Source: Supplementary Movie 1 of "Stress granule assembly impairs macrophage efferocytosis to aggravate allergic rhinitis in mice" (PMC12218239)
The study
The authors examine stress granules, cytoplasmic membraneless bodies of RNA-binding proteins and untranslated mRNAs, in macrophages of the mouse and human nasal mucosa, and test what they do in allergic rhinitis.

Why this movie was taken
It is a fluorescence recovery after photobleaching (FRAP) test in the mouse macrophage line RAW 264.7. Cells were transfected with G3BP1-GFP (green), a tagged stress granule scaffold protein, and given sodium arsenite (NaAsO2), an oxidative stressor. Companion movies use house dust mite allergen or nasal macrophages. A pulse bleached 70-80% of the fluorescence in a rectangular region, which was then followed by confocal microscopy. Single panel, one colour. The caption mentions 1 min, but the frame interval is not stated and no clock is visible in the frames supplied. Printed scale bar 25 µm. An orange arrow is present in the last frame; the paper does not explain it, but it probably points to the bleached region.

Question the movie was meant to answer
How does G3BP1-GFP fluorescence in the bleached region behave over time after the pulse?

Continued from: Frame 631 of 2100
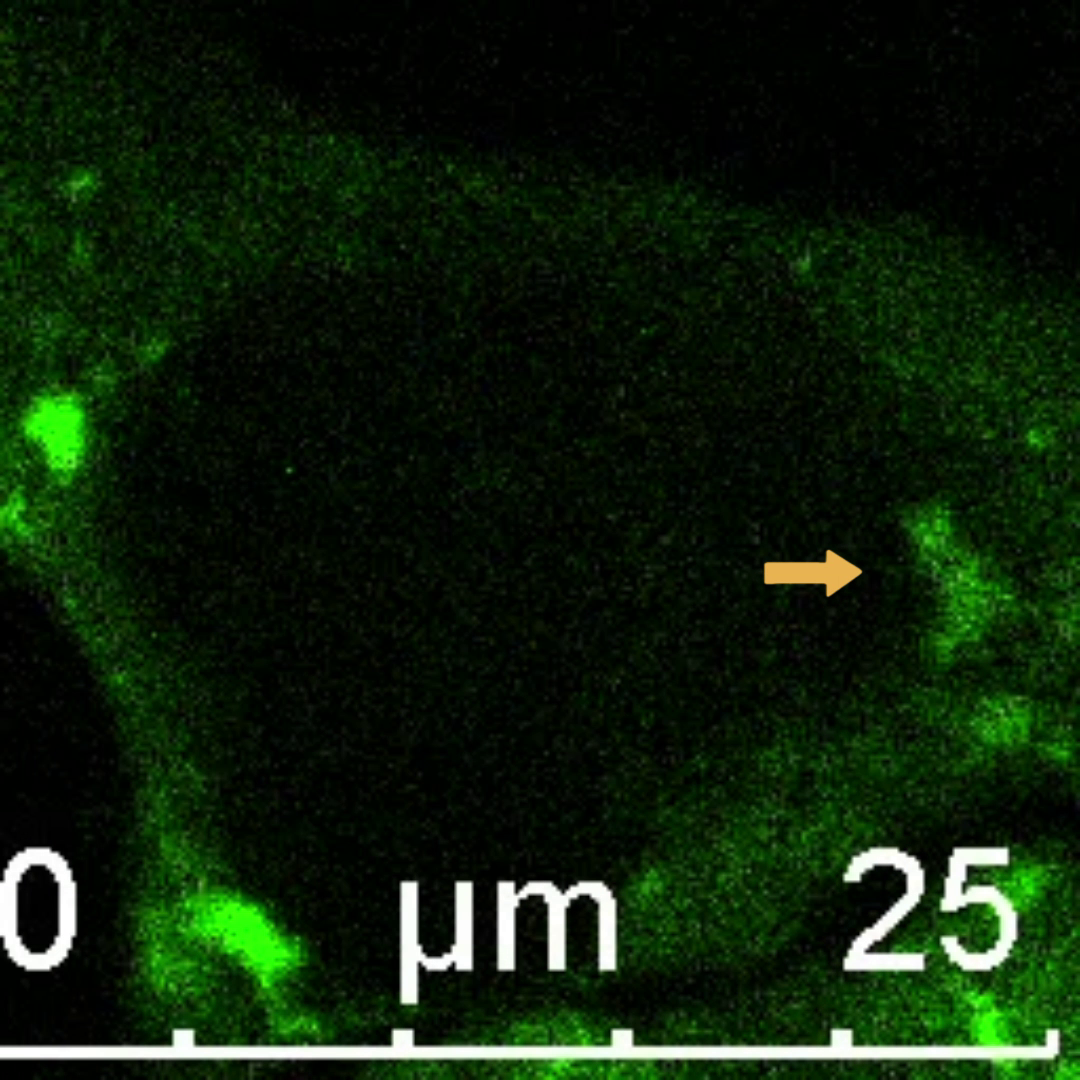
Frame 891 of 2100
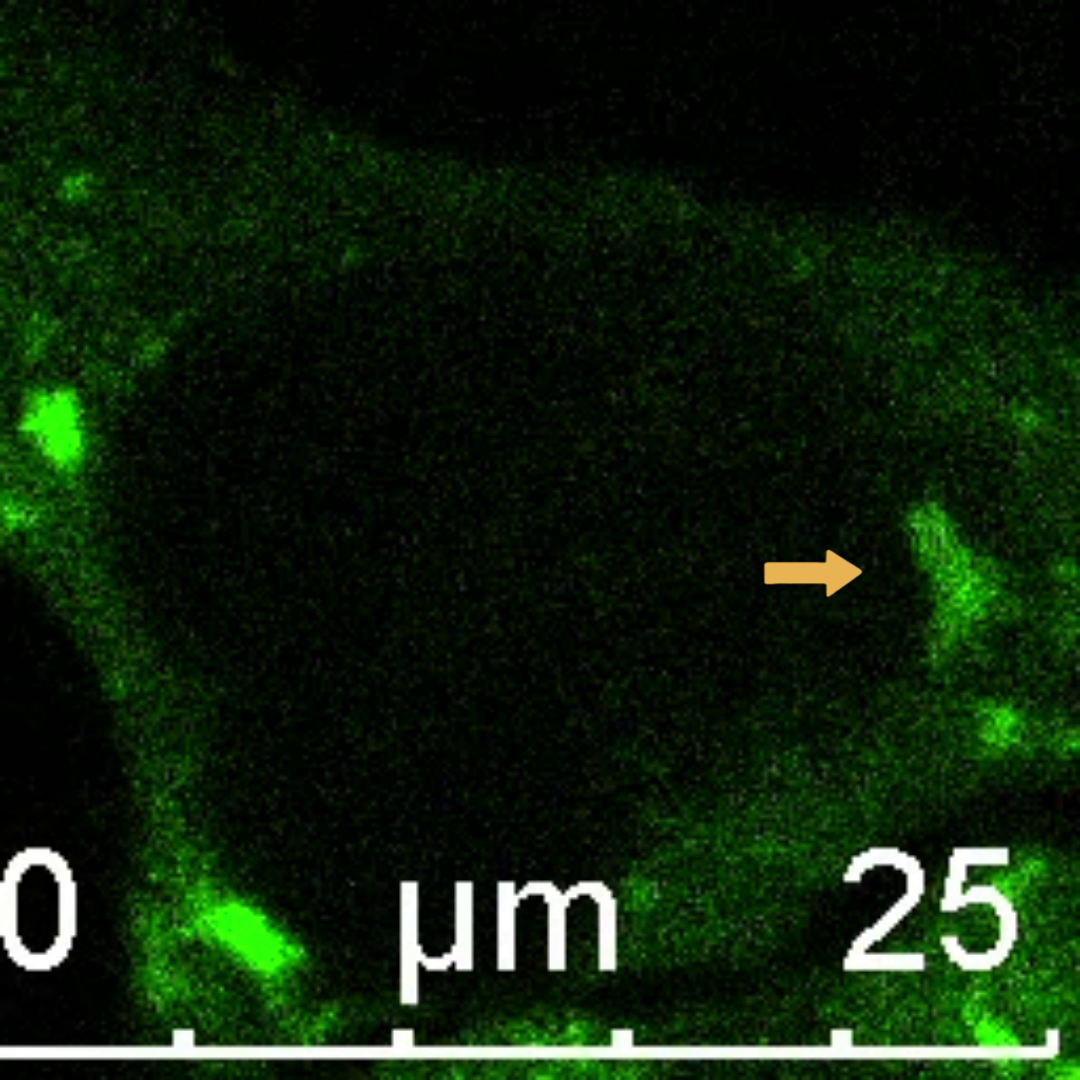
The bleached stress granule continues to gain G3BP1-GFP, but the increase over this interval is modest. Its body is a little brighter and better defined against the cytoplasm, most clearly in its broad middle, yet it is still well below the unbleached granules. Continued slow enrichment fits G3BP1 entering as binding sites turn over. It cannot yet show whether the remaining deficit is slowly exchanging scaffold, a more stably bound fraction, or a shortage of unbleached protein in the cytoplasm.

The small focus just below it changes from a diffuse patch to a tighter, brighter spot, mainly in the later part of the interval. It may be condensing or recruiting G3BP1, but a slight rise into the focal plane would look the same. It stays separate from the recovering granule, so fusion is not supplying the returning signal. The granule keeps its angular, branched outline, again suggesting that its overall architecture outlasts the residence of individual G3BP1 molecules.

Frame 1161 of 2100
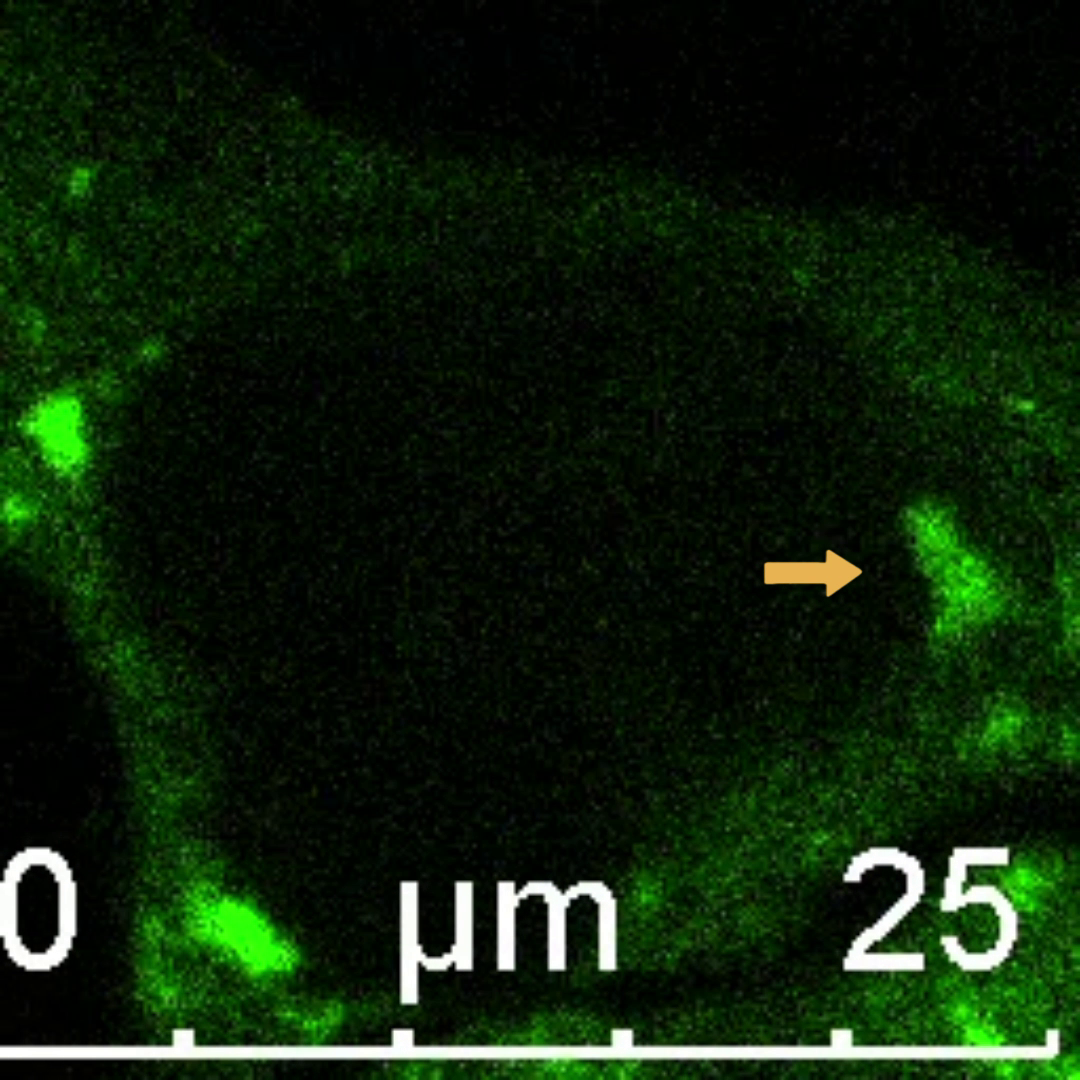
The bleached stress granule is still exchanging its scaffold, and G3BP1-GFP now fills its body more evenly. The gain is small and gradual: the upper arm and broad base merge into a more solid wedge against the presumed nucleus, while the signal remains clearly below that of the unbleached granules. Filling without a visible advancing front suggests that intact G3BP1 reaches sites throughout the condensate, probably because binding turnover, rather than penetration from the edge, sets the pace.

The dilute cytoplasmic pool holds steady while the granule brightens. The cytoplasm can therefore supply fluorescent G3BP1 without being visibly drained, and scanning is bleaching very little of it, so the slow return is unlikely to come from an exhausted reservoir.

The small focus below loosens and dims again, so its earlier tightening was probably a focus shift or fluctuation rather than lasting condensation. The two unbleached granules persist, with no sign of stress recovery.

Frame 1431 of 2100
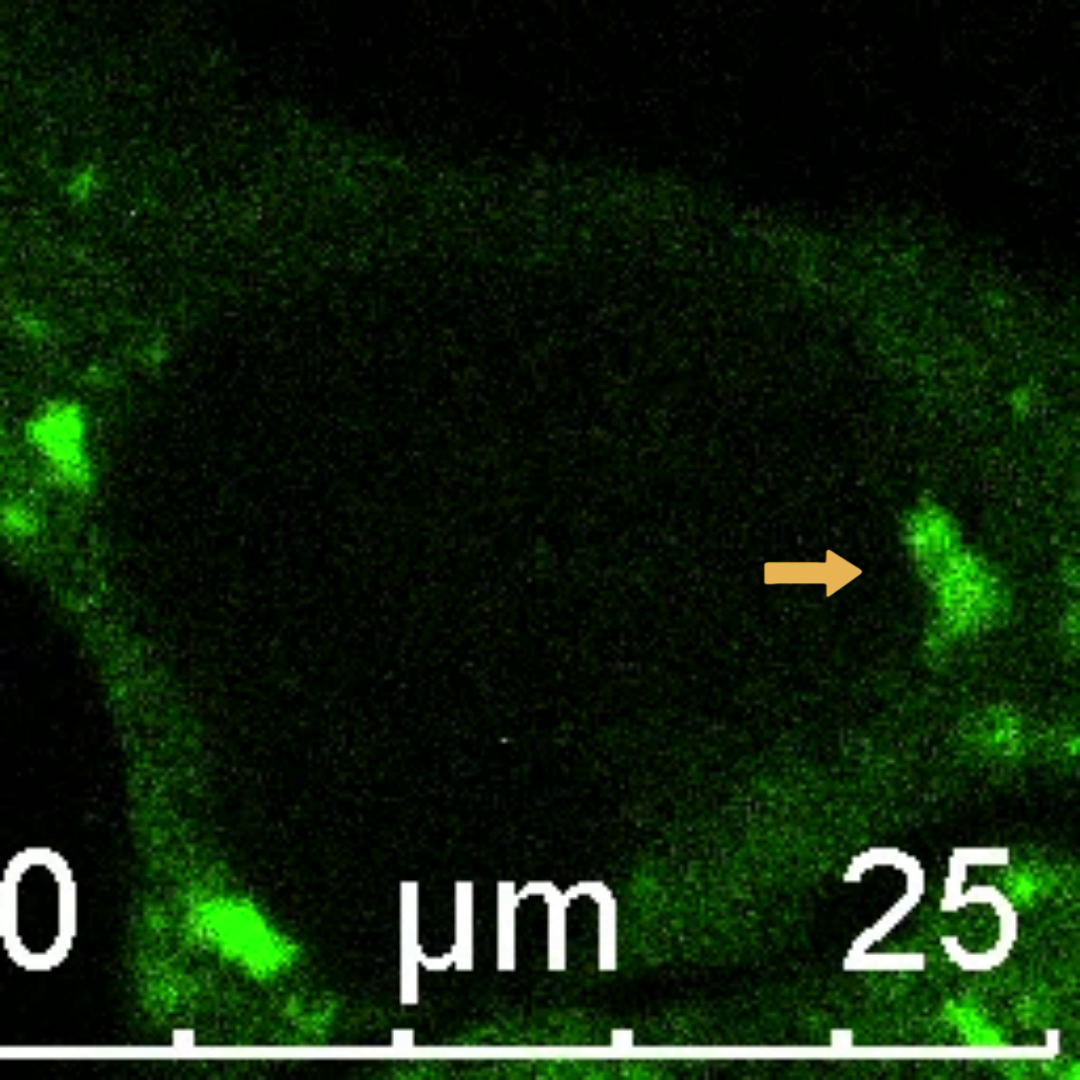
The bleached stress granule is still gaining G3BP1-GFP, but more slowly than before, so recovery is decelerating. Its broad middle and upper arm brighten a little, while the lower tip stays faint and the whole body remains dimmer than the unbleached granules. It has regained roughly 70% of what the pulse removed. What is missing could be G3BP1 that has yet to exchange, G3BP1 held longer in the mRNA-protein network, or fluorescence that the pulse removed from the cell's total pool and that exchange cannot restore.

The unbleached granule across the presumed nucleus slips about 0.3 µm along the nuclear edge and becomes slightly smaller and more tapered. The foci beside it and the recovering granule stay put, so this is local movement or tilting, probably from flow or cytoskeletal pulling, not drift of the whole cell.

A tiny cytoplasmic focus below the presumed nucleus fades late in the interval. It may have disassembled or moved out of focus, and one small loss does not show general granule dissolution. The large granules persist, so assembly remains stable while its molecules exchange.

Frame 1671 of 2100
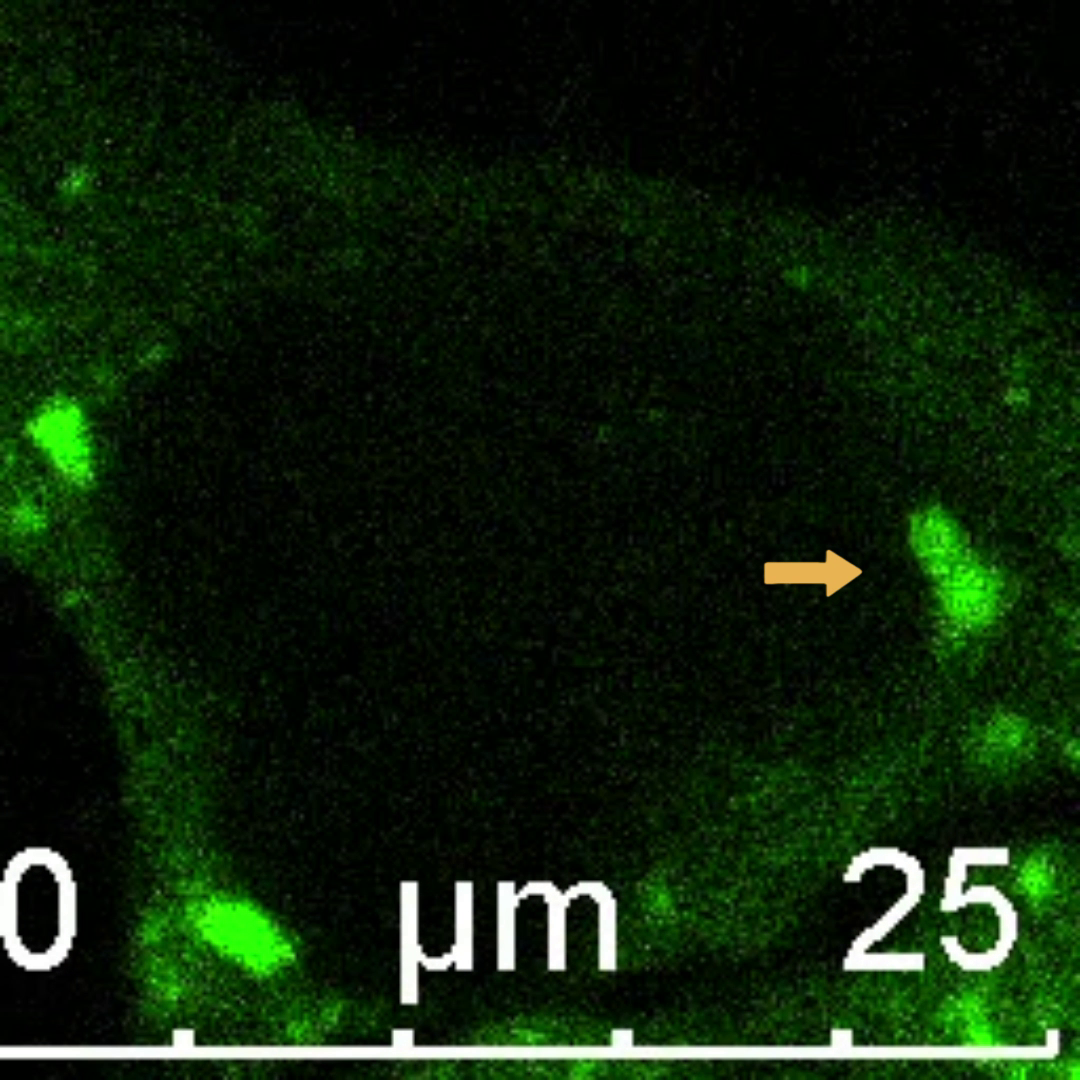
The bleached stress granule is still replacing its scaffold: G3BP1-GFP rises further, most clearly in the broad lower half, whose core now comes closer to the unbleached granules. The gain is about as large as in the previous interval, so part of the missing signal evidently belonged to slowly exchanging G3BP1 rather than a permanently locked fraction. The granule also looks smoother and more compact, with its faint lower tip receding. Slow relaxation of the mRNA-protein network could do this, but so could a small focus shift, and it remains elongated rather than round.

The dilute cytoplasm hardly changes while the granule brightens, so exchange for bleached molecules, which need not drain the pool, explains the gain better than net growth. The small focus below the presumed nucleus, present since the start and faint in the last interval, brightens again in the same place. It probably moved through the focal plane, and its earlier fading was not lasting disassembly. The two large unbleached granules persist, so the stress response shows no sign of reversing.

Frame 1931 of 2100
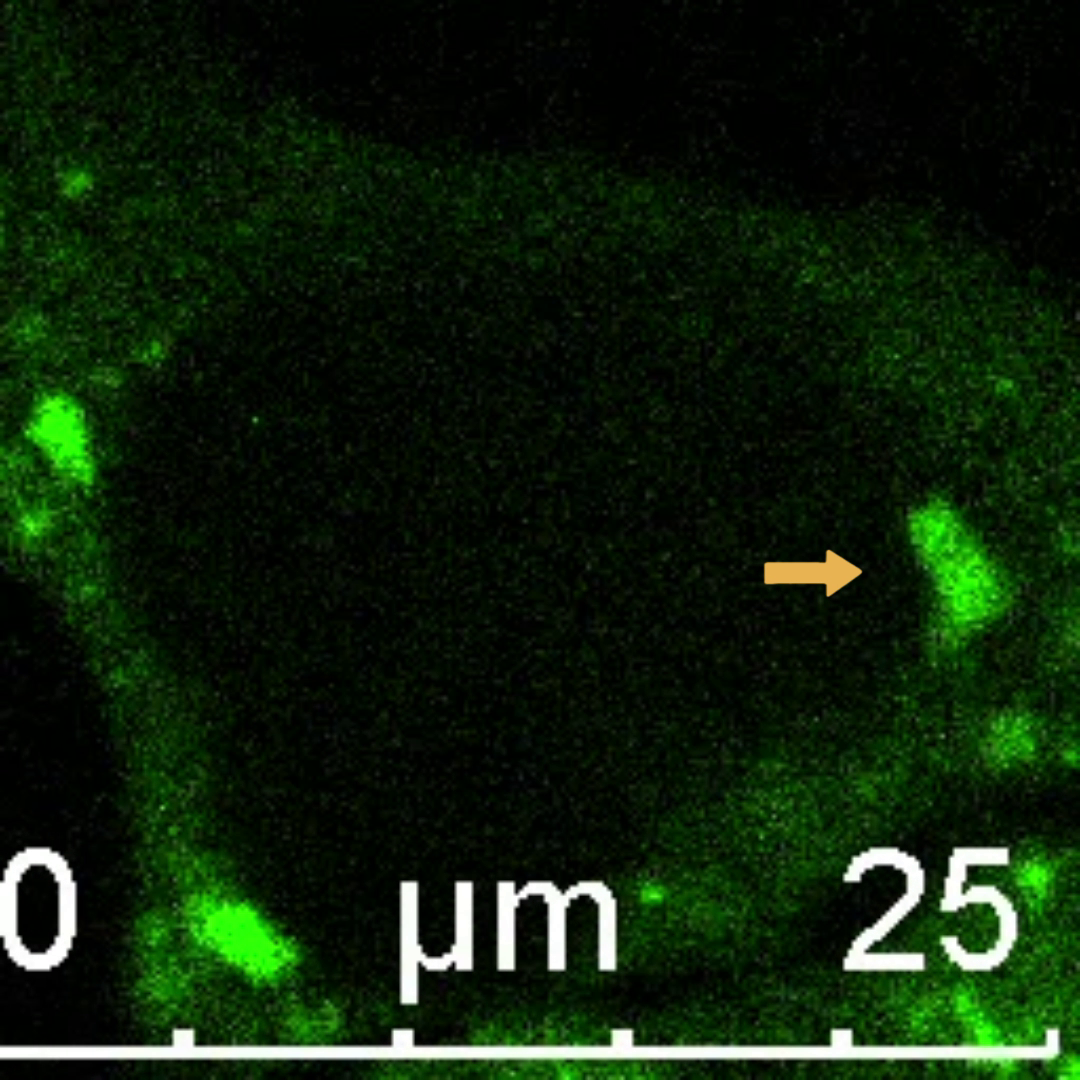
The recovering stress granule is still taking up intact G3BP1, but the gain is now small: it reaches about four fifths of the signal removed by the pulse. The upper arm and broad base look more evenly filled, but the granule stays a little dimmer than the two unbleached ones. A diminishing but continuing rise is what exchange produces as fewer bleached molecules remain to leave, so it does not yet mark off an immobile fraction. Some of the gap could also be G3BP1 bound for longer, or fluorescence the pulse removed from the cell's pool. The dilute cytoplasm stays level, so bleaching by scanning contributes little.

The granule regains its broad wedge and faint lower tip, so the compaction I described last time was probably a focus shift or fluctuation, not relaxation of the mRNA-protein network.

The small focus below the presumed nucleus blurs slightly and then sharpens to about its original brightness, as expected of a persistent body moving through the focal plane. The large unbleached granules persist, with no sign of stress granule disassembly.

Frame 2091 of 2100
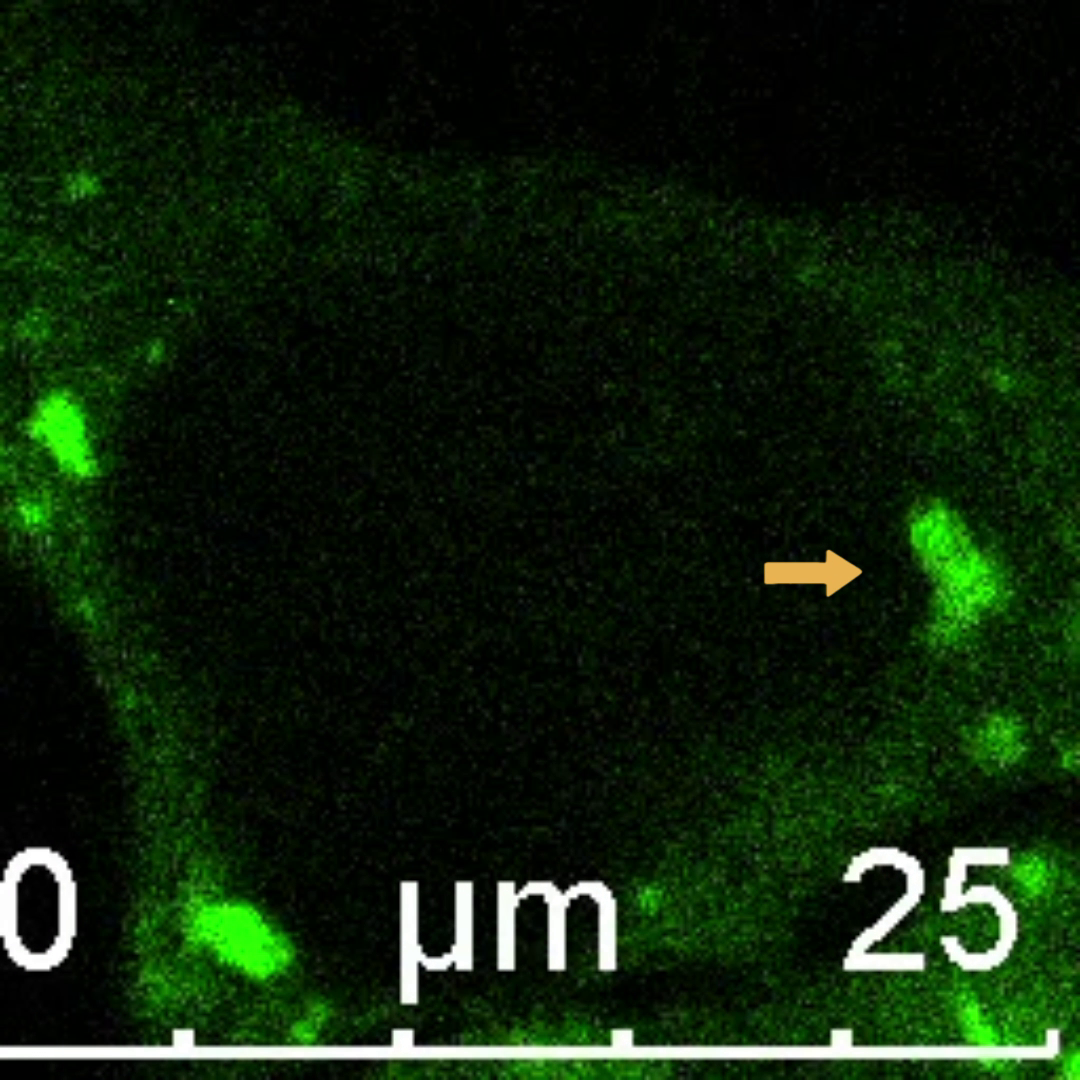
The recovered stress granule changes little in this last short stretch, and any further gain is close to the noise. It remains slightly dimmer than the two unbleached granules. The flattening is what a slow exponential approach would give at this stage, so arrival and loss of fluorescent G3BP1 are nearing balance but have probably not reached it.

The small focus below the presumed nucleus persists without growing, so it shows neither new condensation nor disassembly.

Across the movie, a bleached condensate regained about four fifths of the signal it lost while keeping roughly its place and shape. That figure is an upper estimate, because the granule's brightness before the pulse was clipped. G3BP1 therefore probably exchanges with the cytoplasm within a longer-lived mRNA-protein assembly. The remaining gap need not be immobile scaffold: recovery may be unfinished, and the pulse lowered the dilute pool by a few per cent, a loss that was never made good. Scanning explains little of it, since that pool stayed nearly level afterwards. The unknown frame interval prevents a half-time in seconds.

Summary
Stress granules in this arsenite-treated macrophage behave as lasting assemblies whose scaffold turns over. Arsenite is known to block translation initiation, which frees mRNA for G3BP1 to crosslink into condensates, leaving a dilute pool in the cytoplasm. From frames 1 to 91, three large granules held steady around the presumed nucleus. Between frames 91 and 101 the pulse darkened the elongated granule and the dilute G3BP1-GFP next to it. The site then refilled continuously, reaching cytoplasmic level by about frame 231 and standing above it by 421, as intact G3BP1 probably replaced bleached molecules at binding sites. The rise kept slowing through frames 631, 1161 and 1671, and was small but still present at 1931, ending somewhat below the unbleached granules. The granule regained nearly its original place and outline, no large granule dissolved, and the dilute pool stayed nearly level after the pulse. One unbleached granule slipped about 0.3 µm between frames 1161 and 1301. The frame interval is unknown, so these times cannot be converted to seconds.

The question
G3BP1-GFP fluorescence falls by almost 90% at the pulse (frame 101), then returns gradually and substantially, but not visibly in full. About 14% of the loss is regained by frame 231, 41% by 631, 69% by 1431 and 81% at the end. Half of the final gain is reached near frame 620. Most of the scaffold is therefore probably mobile and exchanges with the cytoplasm, in line with earlier bleaching work in which G3BP1 associated only transiently with stress granules [PMC4344486] and recovered with half-times of about 20 to 35 s in arsenite-treated U-2 OS cells [PMC5014549]. The movie answers the question clearly for the direction and course of recovery in this one granule, and only partly in numbers. Clipped brightness before the pulse makes these percentages upper estimates. Recovery was probably still unfinished, so no mobile fraction can be fixed, and the missing time scale rules out a half-time in seconds. Exchange also does not by itself prove that the granule is liquid.

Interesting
The bleached granule refills its old arm-and-base outline (frames 1, 631, 2091) without rounding. A slower mRNA-protein network could hold the shape while G3BP1 turns over; stable cores have been described in arsenite-induced granules [PMC5014549]. I am moderately sure, since one focal plane cannot exclude confinement by the nucleus. Two-colour FRAP of G3BP1 and tethered mRNA would test this.

A single slow rate describes most of the recovery, with at most a small faster part at the start and no pause between refilling of the cytoplasm and enrichment of the granule (frames 101 to 421). Signal returns along the whole body without a clear front, so binding turnover, rather than diffusion, may limit exchange. I am moderately sure. Half-bleaching a granule and comparing RNA-binding mutants of G3BP1 would separate the two.

The small focus beside the recovering granule stays separate from frame 1 to 2091 despite being close. Tethering, stiffness or a different composition could prevent fusion. I am unsure, because its brightness fluctuates and it may lie at another depth. Fast three-dimensional imaging with nocodazole and markers for P-bodies and stress granules would test this.

